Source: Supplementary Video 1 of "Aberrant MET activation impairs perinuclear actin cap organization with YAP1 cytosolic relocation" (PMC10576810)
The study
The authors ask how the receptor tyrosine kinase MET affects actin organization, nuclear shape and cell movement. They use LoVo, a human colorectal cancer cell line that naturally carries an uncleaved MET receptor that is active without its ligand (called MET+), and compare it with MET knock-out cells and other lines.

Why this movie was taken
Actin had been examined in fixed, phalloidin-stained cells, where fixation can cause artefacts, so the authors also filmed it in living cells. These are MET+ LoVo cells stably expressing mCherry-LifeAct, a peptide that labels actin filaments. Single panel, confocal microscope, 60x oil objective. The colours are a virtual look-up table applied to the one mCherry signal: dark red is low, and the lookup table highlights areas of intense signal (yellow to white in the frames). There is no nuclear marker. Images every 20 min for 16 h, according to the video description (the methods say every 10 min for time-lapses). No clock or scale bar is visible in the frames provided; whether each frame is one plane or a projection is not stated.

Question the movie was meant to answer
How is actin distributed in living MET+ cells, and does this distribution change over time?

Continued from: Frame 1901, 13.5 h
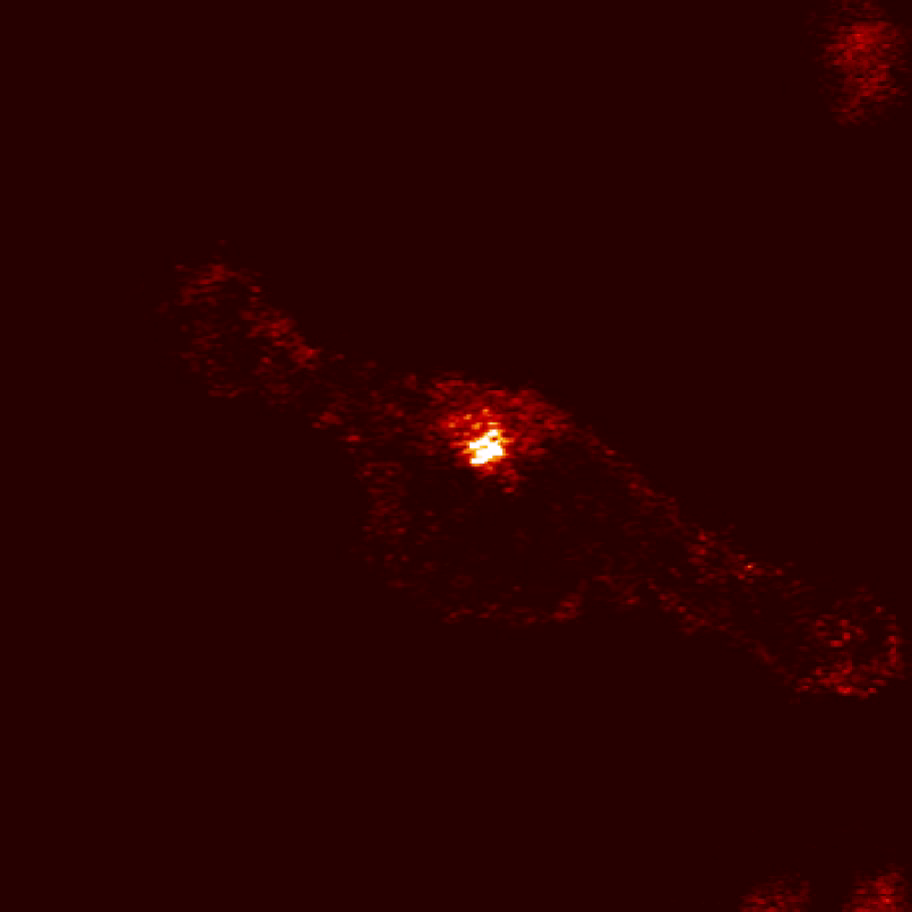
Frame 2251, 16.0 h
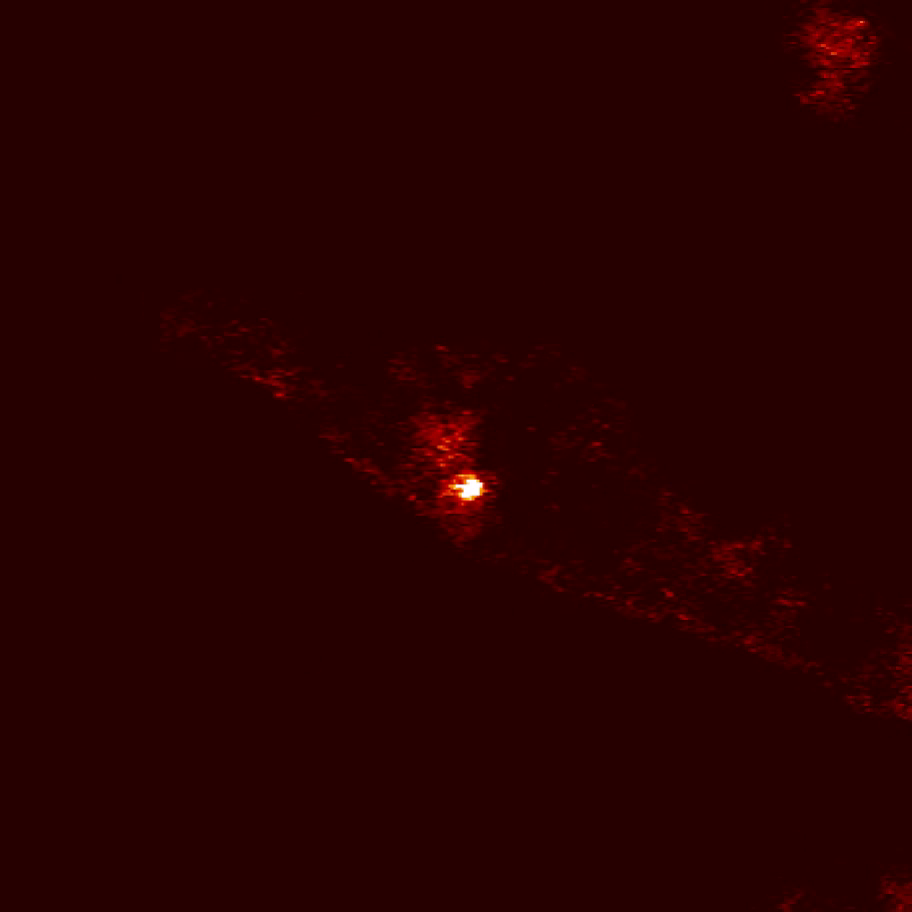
The cell ends the 16 h with its LifeAct store still concentrated but much reduced, and the two units have exchanged places beside the presumed nucleus. By 13.9 h the granular unit had swung from the core's cortical side to lie between the nucleus and the nearby end, and it stayed there until 14.6 h. By 14.9 h it was on the other side of the core, and at 16.0 h the core had crossed to the opposite flank, leaving the granular unit behind it. The core pivots against its partner without separating, as expected of a loosely tethered vesicle cluster.

The core faded at 14.9 h and 15.6 h and partly recovered each time, probably as it passed out of focus over the cell, since the round body beside it was blurred then in the companion brightfield view. Beneath these dips runs a steady decline: the saturated area is now about a tenth of its starting value and peripheral LifeAct is far weaker. The neighbour did not dim, which argues against uniform bleaching, although it is rounded and an imperfect control. The body broadens toward the far end.

This cell therefore keeps a concentrated but mobile LifeAct store. That rules out fixation as its cause, but not lysosomal mCherry or a LifeAct artefact, and without a knock-out comparison here, MET's role remains untested.

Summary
This LoVo cell keeps a concentrated LifeAct store beside its presumed nucleus for 16 h, while its peripheral actin is weaker and short-lived. Active MET could influence this balance through Rho-family GTPases, but the movie does not test that. The store is one dense mass at 0.0 h, frays by 0.4 h and is a dense core with a granular partner by 1.4 h. The two stay together afterwards.

The store changes flanks repeatedly: by 0.7 h, back by 1.8 h, several times between 3.2 and 7.1 h, across and back between 7.8 and 8.9 h, across from 9.2 to 10.7 h, and again by 11.0, 12.4, 13.5 and 16.0 h. The nucleus often moves the opposite way. Both ends persist, with temporary retraction and spreading but no clear migration. The signal also fades: the saturated core is about half its starting area at 7.1 h and a tenth at 16.0 h, with brief extra dips during crossings.

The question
The movie answers partly. In this living cell, LifeAct is very unevenly distributed: a strong juxtanuclear store, a modest cortex, scattered puncta at the ends and no evident thick stress fibres (0.0, 1.1 and 5.0 h). The unevenness lasts to 16.0 h, but the store's place, shape and brightness change (1.1, 5.0, 11.0 and 16.0 h). Fixation cannot have produced it here.

Whether all the signal is filamentous actin is unresolved. Lysosomes can release mCherry from its fusion partner [PMC3931630], LifeAct-induced clustering is possible, and saturation hides amounts. One clearly followed cell, no nuclear marker and no knock-out comparison mean that generality and MET dependence remain untested.

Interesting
Store and presumed nucleus trade places, often within one sampling step (0.0 to 1.1 h). The companion brightfield view of the same cell shows a nucleolus in the dim oval, and a round body on the cell surface that stays beside the core through all these crossings. It is probably attached debris or a protrusion. The core tends to dim when this body is out of focus, as at 13.2 and 15.6 h. Surface and store therefore seem to move together over the cell, which favours rolling of the body or a cortical link over motors moving vesicles alone. Confidence is high for the exchange and moderate for rolling. Fast z-stacks, nuclear and centrosome markers, a cell without the attached body, and nocodazole would test this.

The granular unit shows LifeAct around dark gaps (5.0 h) and stays tethered to the core. It could be actin-coated endosomes: in lung cancer cells, HGF acting on MET drives endosomes to the nucleus and actin polymerisation beside it [PMC8613289]. In lymphocytes, Arp2/3 also builds actin at the centrosome [PMC4802043]. My confidence is moderate for a vesicle cluster and low for its identity. MET, endosome, lysosome and centrosome markers, an acid-sensitive LifeAct tag, FRAP and Arp2/3 inhibition would help.

Core and periphery both fade over 16 h, while the neighbour near the field's edge does not. Uniform bleaching is therefore a weak explanation, though that neighbour is rounded and an imperfect control. Falling reporter expression, real actin loss or slow focus drift could explain it; confidence is low. Unsaturated z-stacks with a second, actin-independent cytoplasmic reporter would decide.

